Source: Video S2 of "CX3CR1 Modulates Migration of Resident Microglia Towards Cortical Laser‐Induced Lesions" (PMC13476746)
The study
The authors make a small laser lesion in the cortex of living, anaesthetised mice, image microglia through a cranial window with a two-photon microscope, and test what the fractalkine receptor CX3CR1 does in the microglial response.

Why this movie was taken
It belongs to the short-term imaging of microglial fine processes. Microglia express GFP from the Cx3cr1 locus (shown in white). The genotype is not stated for the movie; the example images in the matching figure are from heterozygous Cx3cr1-gfp/+ mice, which keep one working copy of the receptor. Stacks were processed as maximum intensity projections. The first time point is before the lesion; the laser was then focused at the middle of the imaged volume. Left: overview, scale bar 35 µm. Right: zoom-in on individual microglia, scale bar 10 µm; the blue line is the authors' track of one fine process. Images are 5 min apart over 75 min; the printed clock appears to read hours:minutes although labelled "min". Some frames are repeats.

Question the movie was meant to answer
Do microglial fine processes change after a laser lesion, and if so how, how soon, and at what distance from it?

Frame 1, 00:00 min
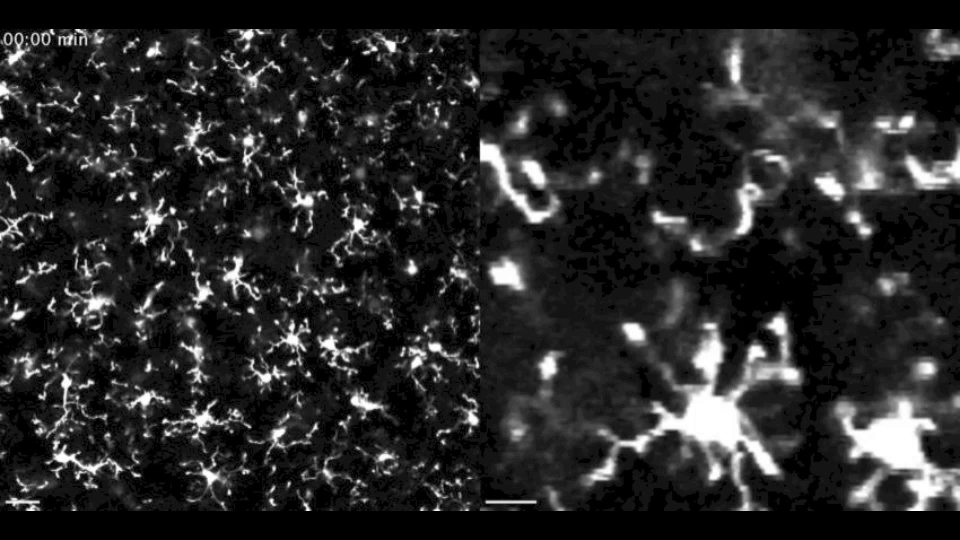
Microglia, the brain's resident immune cells, tile the uninjured cortex here, each small soma holding its own territory with branched processes reaching in all directions. GFP from the Cx3cr1 locus fills their cytoplasm, so it reports cell shape rather than receptor activity; neurons, astrocytes and vessels are present but unlabelled. From other in vivo work, somata of such cells stay nearly still for hours while fine processes extend and retract over minutes, sampling the tissue. Damaged cells release ATP, which through P2Y12 receptors, with ATP also relayed by astrocytes, draws processes toward an injury. CX3CR1 receives neuronal fractalkine, and the study asks whether it shapes this response.

This is the pre-lesion baseline. Somata are spaced fairly evenly across the overview, with no empty zone, no cluster and no shared direction of branches at the centre where the laser will be focused. In the zoom, one microglia sends processes to all sides, several toward its upper side ending in thickened tips, and its neighbour is also branched. Isolated bright pieces nearby are probably processes of cells whose connections are too thin or lie outside the imaged depth. The cells look ramified and surveying, but one time point cannot show motility.

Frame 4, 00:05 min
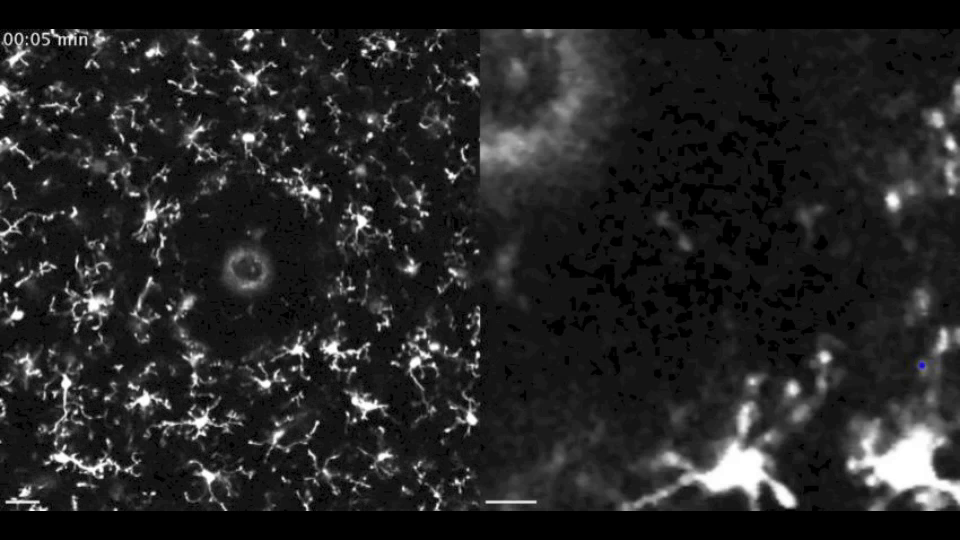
The laser has now injured the cortex, and the first effect is physical damage rather than a microglial response. A hazy ring about 16 µm in radius marks the lesion, probably autofluorescent damaged tissue, as described for such lesions (PMC6513965, PMC7769883). Around it, to roughly 75–90 µm, GFP-filled processes have almost vanished, and a microglia that sat within about 20 µm of the target can no longer be found. Cells there may have ruptured, been bleached, or been pushed aside or out of the imaged depth.

Surviving microglia at the rim have shifted outward: about 10 µm in the near zoomed cell, 6 µm in its farther neighbour, 4 µm around 125 µm from the centre and nothing beyond about 180 µm. A displacement that fades this steeply suggests an expanding or swelling core pushing the tissue, since somata rarely migrate this fast; it could account for much of the emptied zone.

The near cell's lesion-side processes look thinner and beaded, with small bulbs, but no coordinated extension toward the lesion is evident. The tracked process, beside the neighbour, has only its starting point. ATP is probably already leaking from damaged cells, though nothing here reports it.

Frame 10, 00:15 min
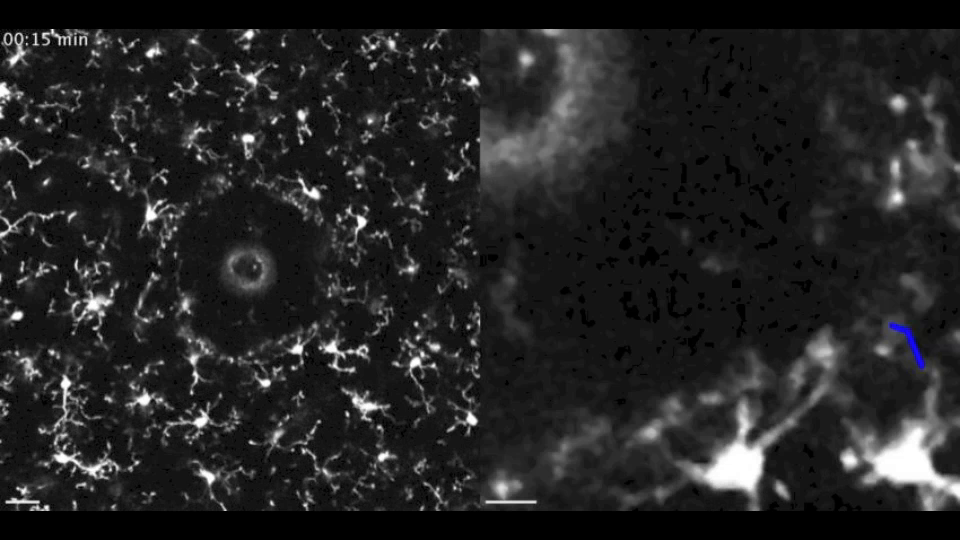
Rim microglia have begun to answer the injury with their processes while their somata stay put. By 10 min the near cell's beaded lesion-side branch is a continuous, thicker process ending in a bulb. By 15 min that tip is broader and slightly nearer the lesion, and faint new processes flank it. Since the branch filled out, its beading was not irreversible fragmentation. Around the cleared zone, short processes now form a patchy fringe facing inward.

The authors' tracked process advances about 7 µm by 10 min, then 3–4 µm more while bending toward the lesion, so the response is under way roughly 90–100 µm from its centre. One track cannot show whether extension generally slows.

The somata barely move, so their earlier outward shift was a brief mechanical push. This directed growth probably reflects P2Y12 sensing an ATP gradient and driving actin assembly at the tips; neither is labelled, and CX3CR1's role cannot be judged here. The lesion core and most of the cleared zone remain without clear microglial processes.

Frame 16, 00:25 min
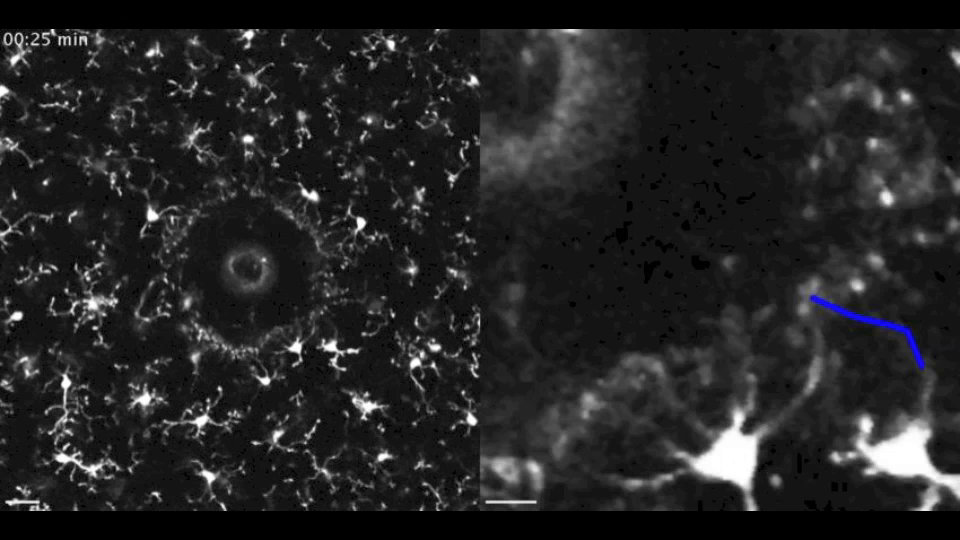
Rim microglia now advance their processes together, turning a patchy fringe into a nearly closed ring of fine, bulb-tipped processes around the cleared zone. The authors' tracked process gains about 7 µm by 20 min and about 9 µm more by 25 min, so its earlier slow step was only a pause. Its 1.5–1.8 µm/min fits the 1.6–2.6 µm/min reported for photodamage responses in mouse cortex (PMC6513965), and its tip is now roughly 75 µm from the lesion centre.

The near cell replaces its broad terminal bulb with several smaller tips farther forward, on a branch that now curves, while other fine processes emerge on its lesion side. The cell is probably redistributing membrane and rebuilding actin at many tips. Rim somata settle about 2 µm back toward the lesion, far less than the tips advance; this looks like pushed tissue beginning to relax rather than migration. The neighbour's tracked tip ends beside this cell's leading tip, so their ownership is hard to separate there.

Convergence from all sides suggests a shared diffusible cue, probably ATP acting through P2Y12. The inner zone remains largely unfilled.

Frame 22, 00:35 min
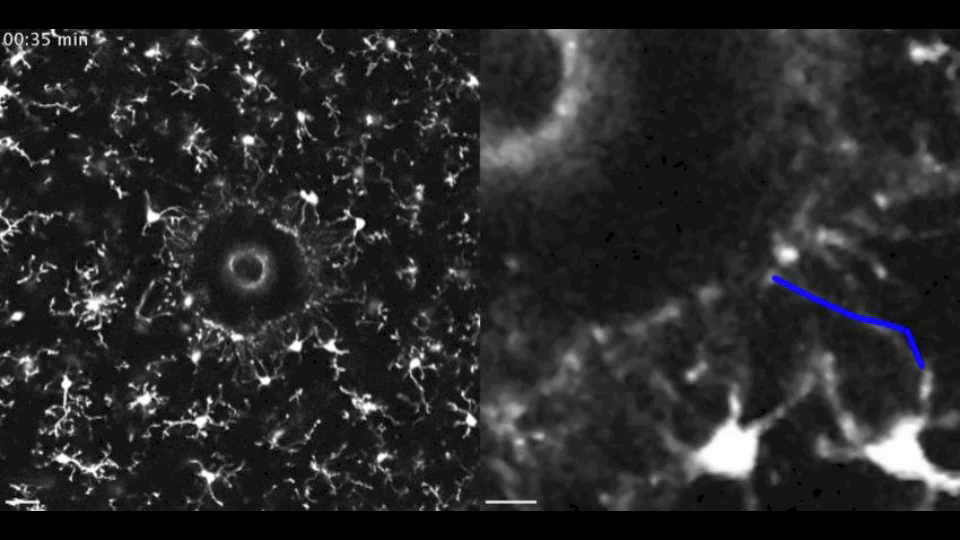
The ring of microglial processes is closing inward: its inner edge goes from about 65–70 to 55–60 µm from the lesion centre. Long, thin processes now run radially from rim somata to that front, while the somata shift only 1–2 µm. Microglia farther out still branch in all directions, so the polarised response remains mostly local.

The authors' tracked process advances about 5 µm by 30 min and 3–4 µm more by 35 min, reaching roughly 65–70 µm from the centre. That is slower than its previous 1.5–1.8 µm/min, yet the ring as a whole keeps moving at about 1.2 µm/min and its leading tips are now ahead of this one. A generally weakening ATP gradient therefore fits poorly; crowding, a local pause or limited membrane supply could slow a single tip.

Advance is not uniform. By 30 min the near cell's curved branch has lost its visible outer part, through retraction, thinning below detection or a small depth change. The neighbour meanwhile replaces short, knobby processes with a longer one that already seems to reach the shortened branch at 30 min and does so more clearly at 35 min. In projection this could be overlap rather than contact. Both cells are probably remodelling branches while other tips keep advancing.

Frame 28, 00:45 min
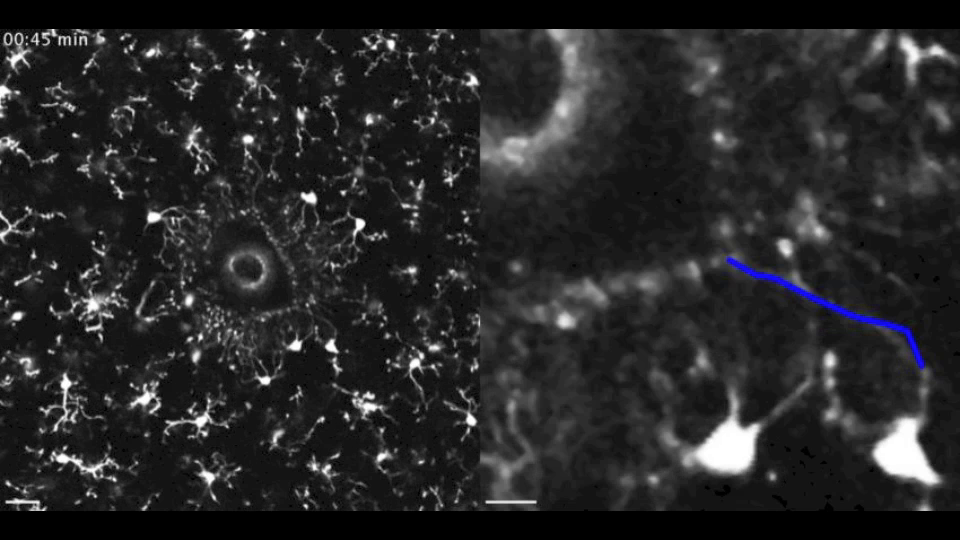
Rim microglia keep closing on the lesion at a pace similar to before. Their bulb-tipped processes narrow the clear zone from about 55–60 to 40–50 µm in radius, and it loses its circular outline, so local fronts advance unequally.

The authors' tracked process gains about 4 µm by 40 min and about 6 µm more by 45 min, reaching roughly 59 µm from the centre, still behind the leading tips elsewhere in the ring. Its recovery to 1.2 µm/min, beside a steadily moving ring, points to local pauses, probably while tips rebuild actin, rather than to a fading ATP gradient.

The near cell's shortened branch now seems to carry a very thin process back toward the front, though it crosses the track. The neighbour's inward process becomes beaded and separates from that branch, so their meeting was transient or only overlap. The near cell's side away from the lesion is now smooth, while the neighbour keeps one outward process; bright process area around the rim has also fallen, possibly because membrane is moving to leading tips. Rim somata have settled about 4 µm back toward the lesion since 5 min, undoing part of the outward push, while cells beyond about 160 µm have not moved, which suggests relaxing tissue rather than migration.

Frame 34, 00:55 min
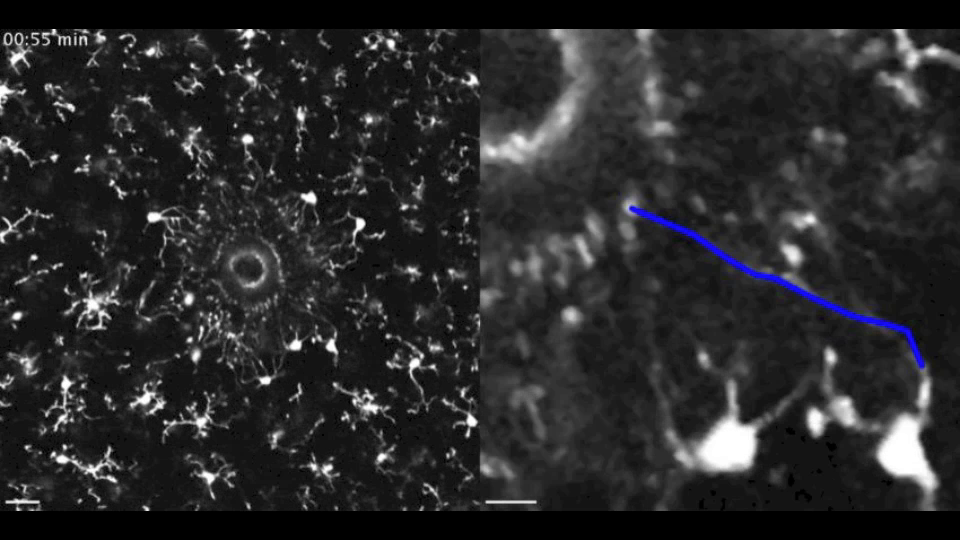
Rim microglia bring their process front from about 45–50 to 35–40 µm from the lesion centre, leaving only a narrow clear band around the damaged core. The ring as a whole still advances at about 1 µm/min, the pace it has held so far. Discrete bulbs, many elongated toward the lesion, shift inward while their shafts are mostly too thin to see, so existing tips are probably advancing rather than just being added.

The authors' tracked process gains about 9 µm by 50 min and nearly 13 µm more by 55 min, reaching roughly 38 µm from the centre. At 1.8 then about 2.5 µm/min, its fastest yet, it catches up with the front after lagging behind it. A less crowded path or a steeper ATP gradient near the source could drive this sprint; in this crowd, linking to a neighbouring tip cannot be excluded.

The neighbour's beaded branch keeps its tip in place but swells into large bright bulbs nearer the soma, its bright area more than doubling; cytoplasm may be pooling there, or new side branches starting. The near cell shows a longer thin process toward the lesion. Both somata remain in place.

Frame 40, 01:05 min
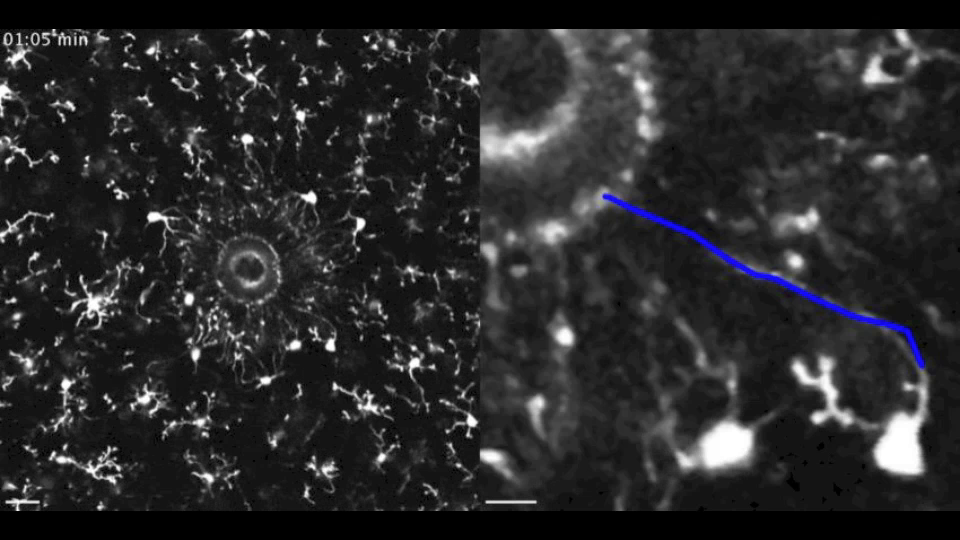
Microglial processes have reached the edge of the damaged core and are largely stopping there. Their separate bulbs now form a nearly continuous beaded shell about 32–34 µm from the lesion centre, well outside the bright inner ring at about 16 µm. Long, thin shafts link it back to rim somata, which stay in place.

The authors' tracked process gains about 5 µm by 60 min but less than 1 µm more by 65 min, ending within the shell. Because neighbouring tips line up at a similar distance, this looks more like arrival than one of its earlier pauses. Contact with damaged tissue, crowding by other tips or a flattened ATP gradient could stop them. Whether the shell acts as a barrier that shields healthy tissue is not tested here.

Behind the front, remodelling continues. The neighbour's bulbous branch sprouts into a larger, forked one with several knobs, while its outward-facing process disappears. At 60 min the near cell's soma looks round and loses its oblique branch, probably because the imaged depth shifted briefly: cells across the field also change, and part of the branch is back at 65 min, thinner than before. This cell's lesion-side process appears longer. Some branches therefore remain active after the leaders arrive.

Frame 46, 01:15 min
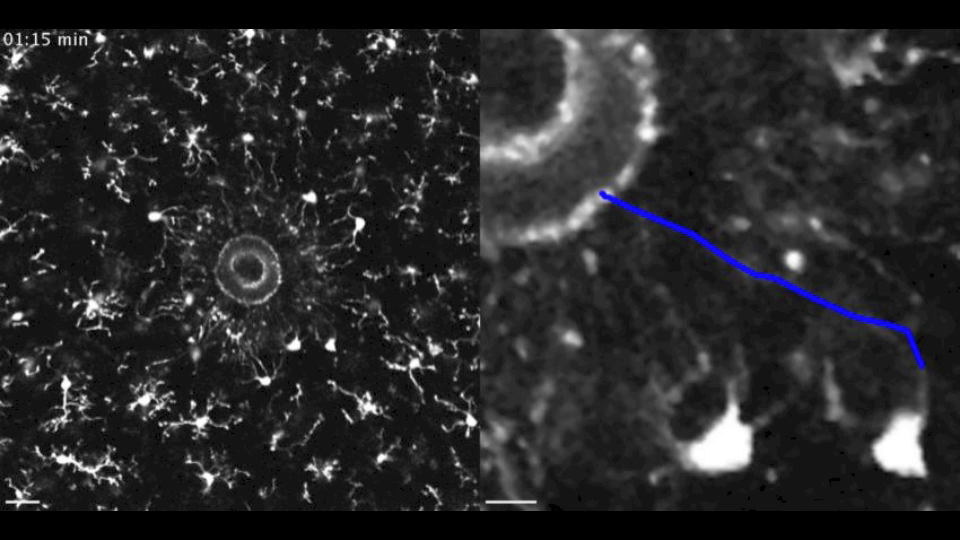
Microglia have stopped advancing and are consolidating the shell around the lesion. The tracked process gains only about 1 µm in 10 min, so its halt at 65 min was arrival rather than another pause. It covered roughly 70–75 µm in total, about 1 µm/min. Meanwhile the beaded shell becomes brighter, smoother and more continuous at the same radius, as if neighbouring tips are spreading and filling gaps, probably by flattening against damaged tissue and each other.

Behind it, the neighbour's forked branch shrinks by 70 min and is a faint stub by 75, while the near cell's lesion-side shafts thin. Real retraction or thinning is the likelier cause, because most rim somata and the field farther out keep their brightness; a small depth change could still hide some fine branches.

The nearby somata stay put, and outer microglia remain branched in all directions. In this movie, processes responded within 10 min, up to about 100 µm away, and encircled the core by 65–75 min. Nothing here shows whether that shell seals the damage off, and without a receptor-deficient comparison CX3CR1's role remains open.

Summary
Microglia tile the cortex and meet local damage by redirecting fine processes rather than migrating. Before the lesion (0 min), they are branched in all directions. At 5 min, the laser has left a damaged core inside a zone almost empty of GFP-filled processes, about 75–90 µm in radius, and nearby somata have been pushed outward by up to about 10 µm, probably by tissue swelling. They settle back about 4 µm by 45 min, as if the tissue relaxes. By 10–15 min, rim cells extend processes inward. By 25 min, these form a nearly closed ring of bulb-tipped processes, whose inner edge moves from about 70 µm from the centre to 35–40 µm at 55 min, a fairly steady 1 µm/min. The single tracked process advances in bursts within that steady front, fastest at 50–55 min (about 2.5 µm/min), then stops by 65 min. By 75 min, tips form a nearly continuous shell about 33 µm from the centre. From other work, ATP acting through P2Y12 probably drives much of this growth: mice lacking P2Y12 respond more slowly and converge less well, but still respond (PMC7769883). Neither this pathway nor any shielding by the shell is tested here. Outer microglia stay ramified.

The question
Yes, fine processes change: they polarise, extend toward the lesion and converge into a shell, while other branches shorten or disappear. Directed growth is visible by 10–15 min, coordinated by 25 min and arrested by 65–75 min. Responding processes start up to about 100 µm from the centre, and cells with somata roughly 90–125 µm away are clearly polarised; a few at about 135–170 µm lean toward the lesion, and those farther out show no reliable bias. The 0, 15, 35, 55 and 75 min frames show this sequence.

The movie answers clearly that and how processes change, but only partly how soon and how far: sampling is every 5 min, with one lesion, one track and a single pre-lesion time point, and the two scale bars agree only to about 10%. It cannot reveal CX3CR1's role.

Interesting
1. The shell forms about 16 µm outside the bright inner ring, rather than on it. Damaged tissue or another cell layer may block entry. The gap is clear; its cause is uncertain. Dead-cell dyes and labelled astrocytes or extracellular space could identify what fills it.

2. Rim microglia lose many visible processes, especially those facing away from the lesion, so by 75 min several somata look compact. Bright process area around the rim falls by about half, against about one fifth farther out. They may reallocate membrane and actin, leaving surrounding tissue temporarily less surveyed. I am moderately confident, since depth shifts could hide branches. Volumetric imaging with a membrane label, continued for hours, could measure loss and recovery.

3. The tracked process pauses and then sprints while the ring around it closes steadily, so single tips and the whole population behave differently. Local actin rebuilding, crowding or a steeper ATP gradient near the core could explain this. Confidence is low, because tips may have been mislinked in the crowd. Sparse labelling, faster imaging and an extracellular ATP sensor, with P2Y12 blockade, could test it.

